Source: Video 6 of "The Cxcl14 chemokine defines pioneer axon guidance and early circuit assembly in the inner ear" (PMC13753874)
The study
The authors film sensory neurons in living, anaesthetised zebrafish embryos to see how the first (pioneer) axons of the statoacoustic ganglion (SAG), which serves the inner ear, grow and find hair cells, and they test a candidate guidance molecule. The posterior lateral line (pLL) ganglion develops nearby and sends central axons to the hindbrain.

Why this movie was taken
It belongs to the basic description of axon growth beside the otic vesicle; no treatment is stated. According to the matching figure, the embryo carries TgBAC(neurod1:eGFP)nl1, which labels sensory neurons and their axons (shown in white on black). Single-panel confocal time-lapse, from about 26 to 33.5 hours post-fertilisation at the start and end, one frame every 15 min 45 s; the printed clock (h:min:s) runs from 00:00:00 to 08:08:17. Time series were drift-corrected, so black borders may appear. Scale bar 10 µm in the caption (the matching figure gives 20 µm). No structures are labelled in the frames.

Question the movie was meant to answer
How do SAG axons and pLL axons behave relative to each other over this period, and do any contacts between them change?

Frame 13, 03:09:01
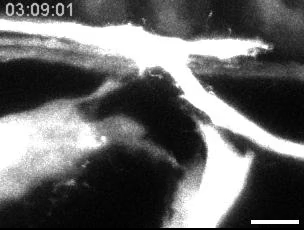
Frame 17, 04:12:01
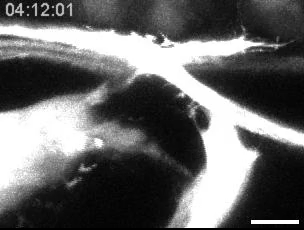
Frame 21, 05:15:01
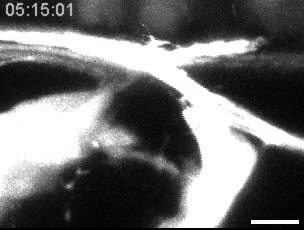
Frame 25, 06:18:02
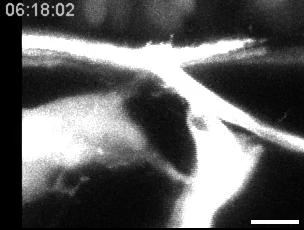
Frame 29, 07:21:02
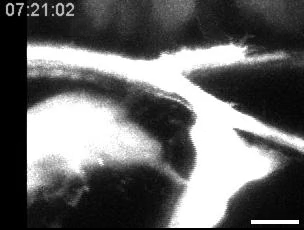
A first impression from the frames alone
A late labelled group joins the pLL trunk partway along it and keeps the junction. Seen: the group is absent at frame 3 and dim at frames 4-8. It makes slender contact at frame 10, has a thick shaft by frame 13 and a broad junction from frame 14 to the end. Fine strands run from the junction toward the hindbrain at frame 29. The background does not mention a third labelled population entering the pLL path. Inference: later sensory neurons may reach the hindbrain by fasciculating with an established pLL tract. They could be posterior SAG cells, middle lateral line or glossopharyngeal neurons. Saturation hides whether fibres run alongside the trunk or only overlap it.

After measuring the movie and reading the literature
A late nerve-cell group meets the lateral-line nerve
In one fish embryo a glowing cell group rises from below beside the ear and meets, in projection, the lateral-line nerve near its brain entry; it is probably the forming glossopharyngeal/vagal ganglion, and the movie cannot show whether its axons follow that nerve.

The tests that would settle the interpretation cannot be run here: no depth data, no ganglion marker, no traced axon, no ablation. What follows is one event in one embryo.

Seen. As the ear's first axons are being laid down, a second labelled population arrives. In Video 6 nothing lies at the lower border behind the SAG in frames 1-2. From frames 3-4 a broad mass comes up from ventral, and brightness in a fixed box rises from 4 to 192 by frame 13. Its gap to the pLL root falls from 59.8 px at frame 4 to 21.8 at frame 9, reopening once at frame 8; about 10 px of this is the trunk moving. From frame 10 they are connected at the threshold used; a neck becomes a shaft and then a wide junction kept to frame 32.

Two details change. Thin processes leave the trunk towards the group in frames 5-7, but my path test found no bridge above background before frame 10. The strands at frame 29 do not follow from the joining, since the same edge bears fringes from frame 1.

Inferred: identity. The best match is the forming glossopharyngeal/vagal ganglion. In this line, condensing vagal cells appear ventral to the pLL ganglion by 28 hpf, and epibranchial cells move dorsally to coalesce just below it (PMC3170370). A middle lateral-line ganglion is not excluded; posterior SAG cells are unlikely.

Untested: that later neurons reach the hindbrain along the pLL tract. The paper uses maximum projections, the trunk is clipped, and my trunk-width measurement failed. Video 3's softer contrast shows the group narrowing into a shaft at the trunk, which suits a joining root but also overlap. Epibranchial and lateral-line axons later end in different plexuses.

Replication is absent: 0 of 5 other movies. Video 3 is the same embryo. Videos 1 and 2 are mostly too young. Videos 4 and 5, cxcl14 crispants, nominally run to about 32 hpf and show no junction in sampled frames; treatment, field and unreliable ages weaken this, but it counts against. One embryo carries two captioned ages.

The source text as read names no third ganglion; its figures were not available. I judge this an ordinary event, mostly known; the small detail left is how the newcomer first meets the pLL root. Tracing axons in unsaturated stacks with phox2b labelling would decide it.

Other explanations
1. Overlap in projection, at different depths. FOR: projection, saturation, no z; no measured bridge before frame 10. AGAINST: a neck at 10-11 and a junction kept for over 5.5 h, though lasting overlap would also look stable. About 0.35 that no true fibre joining occurs (this can hold whatever the identity).
2. Middle lateral-line ganglion or late pLL neurons. FOR: would naturally share the pLL root. AGAINST: ventral arrival and dorsal movement suit epibranchial cells better. About 0.17.
3. Posterior SAG cells. AGAINST: the group enters at the border, separate from the SAG lobe; a thin SAG process later meets its edge. About 0.05.
4. Drift or refocus revealing an old structure. FOR: field drifts (black borders later), trunk moves about 10 px in frames 4-9, Video 3 has its border here too. AGAINST: the gap closes by 38 px. About 0.1 as main cause.
5. The pLL ganglion sliding into view. AGAINST: the trunk continues separately to the lower right. About 0.05.

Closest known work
Nearest: PMC3170370 (passages opened). Same: neurod1:EGFP line, time-lapse; EGFP cells of the condensing vagal ganglion appear ventral to the pLL ganglion by 28 hpf and assemble just below it. Differs, and all that is left as new: the joining with the pLL root, with trunk processes beforehand; not described in the passages read (its movies were not seen).
PMC6415755 (passages opened): VII, IX, X central projections at 4 dpf, with lateral line axons in a separate plexus; late stage, no joining.
PMC3866233 (passages opened): glossopharyngeal/vagal placode at 24 hpf and ganglia at 3 dpf; no axon behaviour in passages read.
PMC10651105 (searched inside): same laboratory's SAG assembly paper; no relevant hits.
Zecca et al. 2015, cited by the source for bundle order, was not found and not read.

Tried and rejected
Trunk width each side of the junction: fork finder failed in many frames, no result. Bottleneck path for a bridge before frame 10: not above background, although a strand is visible with gain. Registering Video 3 to Video 6: r=0.71 at one frame; one run gave no output; a restricted run put main frames 7, 9, 11, 13, 16 at Video 3 steps 12, 12, 16, 17, 20 where a constant five-step offset predicts 12, 14, 16, 18, 21, so 2 of 5 exact and identity rests mainly on matching shapes. Frame 29 strands as new axons: rejected. Video 3 as an independent repeat: rejected. My earlier statement that all four other movies are simply younger: withdrawn, as the clocks of Videos 4 and 5 run about 10 h. My earlier statement that the gap closed far more than the trunk moved is now quantified: about 10 of 38 px is trunk movement.

